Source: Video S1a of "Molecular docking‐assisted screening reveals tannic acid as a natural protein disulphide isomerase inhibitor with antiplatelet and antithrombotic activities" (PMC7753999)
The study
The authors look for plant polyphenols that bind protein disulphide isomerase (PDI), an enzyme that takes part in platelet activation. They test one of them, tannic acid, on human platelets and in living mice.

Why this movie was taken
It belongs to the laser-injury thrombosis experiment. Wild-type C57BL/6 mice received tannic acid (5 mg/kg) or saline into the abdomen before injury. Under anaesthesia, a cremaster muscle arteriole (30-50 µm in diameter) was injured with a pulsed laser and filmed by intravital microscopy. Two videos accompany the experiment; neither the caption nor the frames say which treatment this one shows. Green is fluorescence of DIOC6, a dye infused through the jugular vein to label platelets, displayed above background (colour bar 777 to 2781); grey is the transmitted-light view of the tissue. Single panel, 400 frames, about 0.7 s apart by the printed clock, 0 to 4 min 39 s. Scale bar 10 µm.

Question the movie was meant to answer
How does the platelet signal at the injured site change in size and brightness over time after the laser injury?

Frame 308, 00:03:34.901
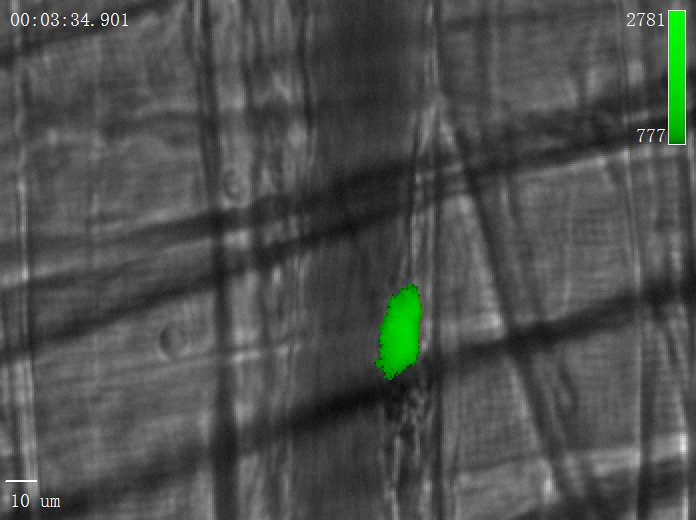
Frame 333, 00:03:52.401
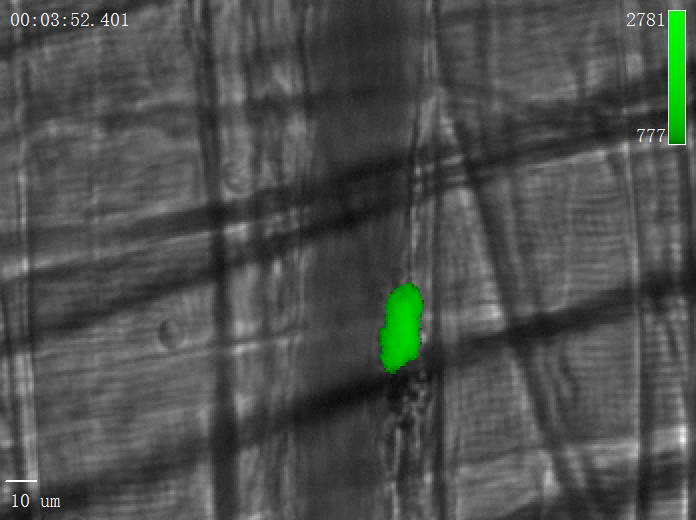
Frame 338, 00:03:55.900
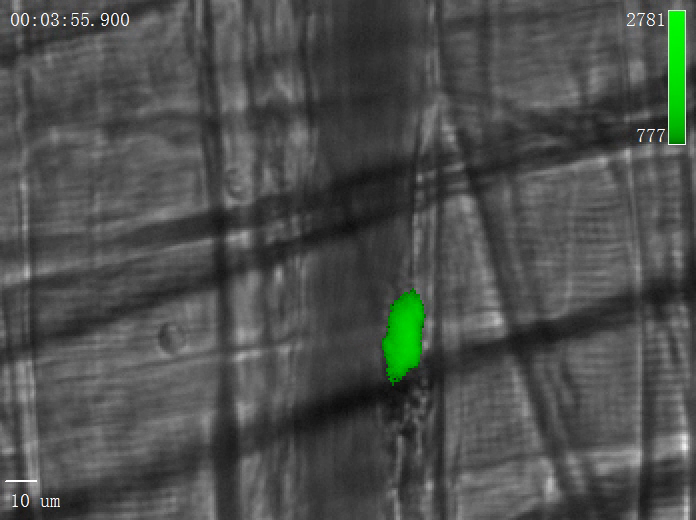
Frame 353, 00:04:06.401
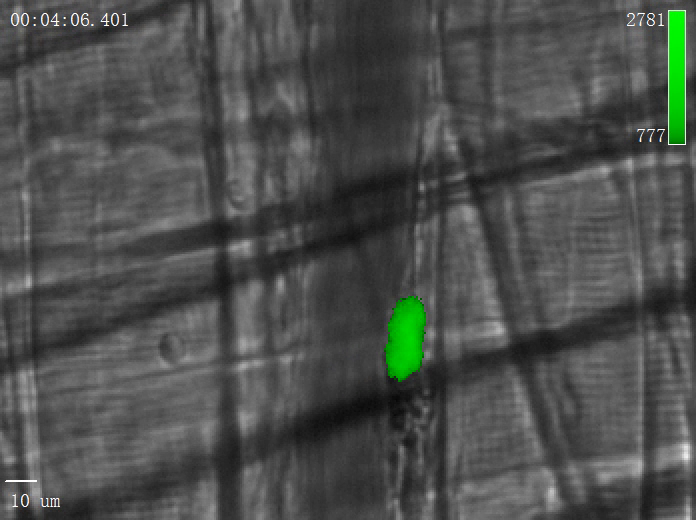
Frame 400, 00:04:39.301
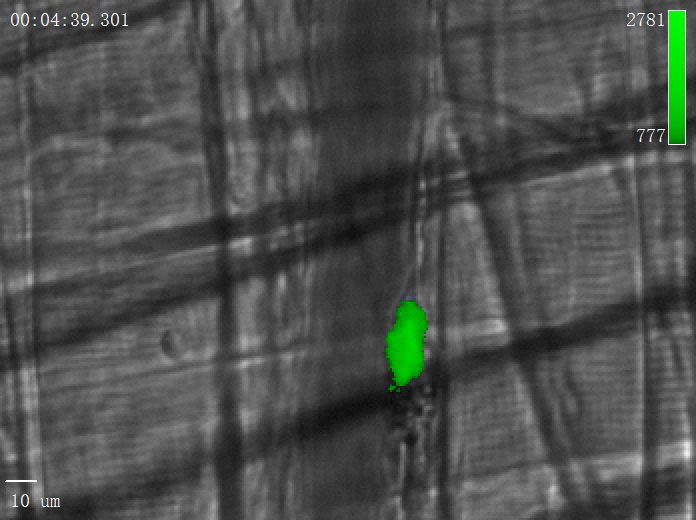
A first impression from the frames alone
A dim hook-shaped DIOC6-positive body crosses the thrombus surface, joined at its upstream side and free at its tail side. At 4:23.2 the body is a dim arm arching off the lumen-facing side, with an unlabelled gap between arm and thrombus. It reaches the tail corner, trails past it and is gone by 4:25.3, at a mean speed of about 15 µm/s. The mass it leaves has nearly the same area. Inference: it could be a leukocyte rolling or tethered on the platelet surface (elsewhere through P-selectin and PSGL-1), a platelet sheet or aggregate held by a strand from upstream, or a shell layer peeling off. The gap and the upstream attachment suggest tethering more than free passage, but movement during the exposure could also draw out the shape. It comes more than three minutes after the peak, so the remaining mass may still be adhesive.

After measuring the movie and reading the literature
Leukocyte-sized glowing body briefly skims a shrinking clot
Once in one control-mouse movie, a compact dye-positive body of unproven identity, possibly a white blood cell, appears on the upstream edge of a shrinking platelet clot, moves along its surface for about two seconds and is gone, and its "hook" shape in a single frame may be blur along its path.

What the body is, whether it sticks and by which molecules cannot be tested here: there is no cell marker, exposure time, depth, local flow speed or raw stack. What follows is one event in one of two movies.

The movie is the vehicle control; the arrow in Fig 6D puts flow from top to bottom. The thrombus peaks at frame 107 and shrinks to about 2,600 px.

The event is real. At frame 376 a compact, bright bulge appears on the upstream, lumen-facing shoulder. At 377 there is an arc into the lumen, brightest at its far end. At 378 a blob sits on the tail corner, at 379 a faint streak trails downstream, and at 380 no green body remains. The area excess at 377 is 2,064 px against a typical deviation of 28 px. The path is about 28 µm in 2.1 s.

The first reader's shape needs correcting. At 377 dim pixels close the gap on the tail side, giving a nearly closed ring, not a hook fixed only upstream. Because the body is compact before and after, blur along its route is the simplest account (0.6, inference). Against it, much of the movement must then fall inside one exposure.

A transmitted-light view at 380 shows a compact bright body about 10 µm past the tail, the strongest transient in that box over 400 frames. Larger values occur elsewhere in the strip, and the body is not green at 380.

At frame 307 a round, detached body of 9.4 x 11.3 µm appears once, with signal 325 against 319 and 333 at 376 and 377. That is leukocyte size, and DIOC6 stains nucleated blood cells (PMC8819951). But the signal then falls to 157 and 44, the match depends on background, and the 307 body has no transmitted-light counterpart. I put a leukocyte at 0.55 and a platelet aggregate at 0.3. Peeling is unlikely: thrombus signal is 683 before and 673 to 662 after, against about 320 in the body.

The tannic acid movie shows no equivalent, but its display floor is higher (2396 against 777), so this says nothing about the drug.

The paper does not report the event; its last still is at 250 s. Rolling on platelet surfaces and neutrophils at laser-injured arterioles are already in print. What remains is one unlabelled example, and a caution: one passing body raised the green area by about 76% for one frame (2,664 to 4,696 px).

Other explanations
Identity (with leukocyte 0.55): 
1. Platelet aggregate or embolus from upstream, briefly held, 0.3. For: DIOC6 is used here as a platelet label; the body spreads and fades. Against: leukocyte-like size of the 307 body, which may be a different kind of object; compact bright body at 380.
2. Peeling shell layer, 0.05. For: the thrombus loses area in steps earlier (frames about 115-127). Against: no step loss against about 320 units in the body; it starts as an addition on the upstream shoulder. A shell below the display threshold is not excluded.
3. Other or unresolved, 0.1.
Shape and motion (can coexist with any identity): 
4. Real strand or tether to the upstream shoulder, 0.2. For: the arm runs from the shoulder to a brighter head. Against: broad band, bridged on the tail side, gone next frame. 
5. Passage in another focal plane without contact, 0.3. For: no depth information; flow not measured. Against: about 13 µm/s is slow for an arteriole (established knowledge), but flow next to a thrombus may be slow.
6. Drift, focus or codec artefact, below 0.02. Against: local and sequential over four frames; no repeated frames.

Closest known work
Nearest opened: PMC8819951. DiOC6-stained nucleated cells in a flow chamber; granulocytes attach briefly to and roll on platelet-covered surfaces, and crawl among thrombi. Same: dye, brief contact with platelets. Differs: ex vivo human blood, nuclear and granulocyte markers. What is left as new is only one unidentified example in a mouse arteriole.
PMC4334884 (opened): review citing neutrophil accumulation at laser-injured cremaster arterioles before platelets. Same model; differs in timing and behaviour.
PMC4673595 (opened): review; immobilised platelets capture flowing leukocytes through P-selectin and support rolling.
PMC4928115 (opened): neutrophils on P-selectin with 2-30 µm tethers and microjumps; relevant to the tether rival, no thrombus.
PMC7176859 (opened): same laser and DIOC6 assay; passages returned mention no leukocytes.
PMC3733958 (opened): neutrophil cathepsin G and arteriolar thrombi; passages returned do not describe this motion.
Not openable: PMC2174847 (neutrophil tethers on platelets, known from a reference).

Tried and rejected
- Artefact: no repeated frames; 377 stands far above area noise.
- Peeling: no step in thresholded signal; blind below threshold.
- Signal conservation: 325, 319 and 333 above threshold for 307, 376 and 377, but 157 and 44 at 378-379, and dependent on the assumed background. Not used as proof.
- Transmitted-light search: positive at 380, negative at 303-311 around the frame-307 body, so sensitivity is 1 of 2; larger values elsewhere in the strip at other frames were mostly not inspected.
- Repeat in S2b: inspected green candidates are drift or edge changes; transmitted-light maxima at 47-49 showed no clear body on inspection.
- Main-movie bumps at 159, 177 and 276-277: edge changes, not separate bodies.

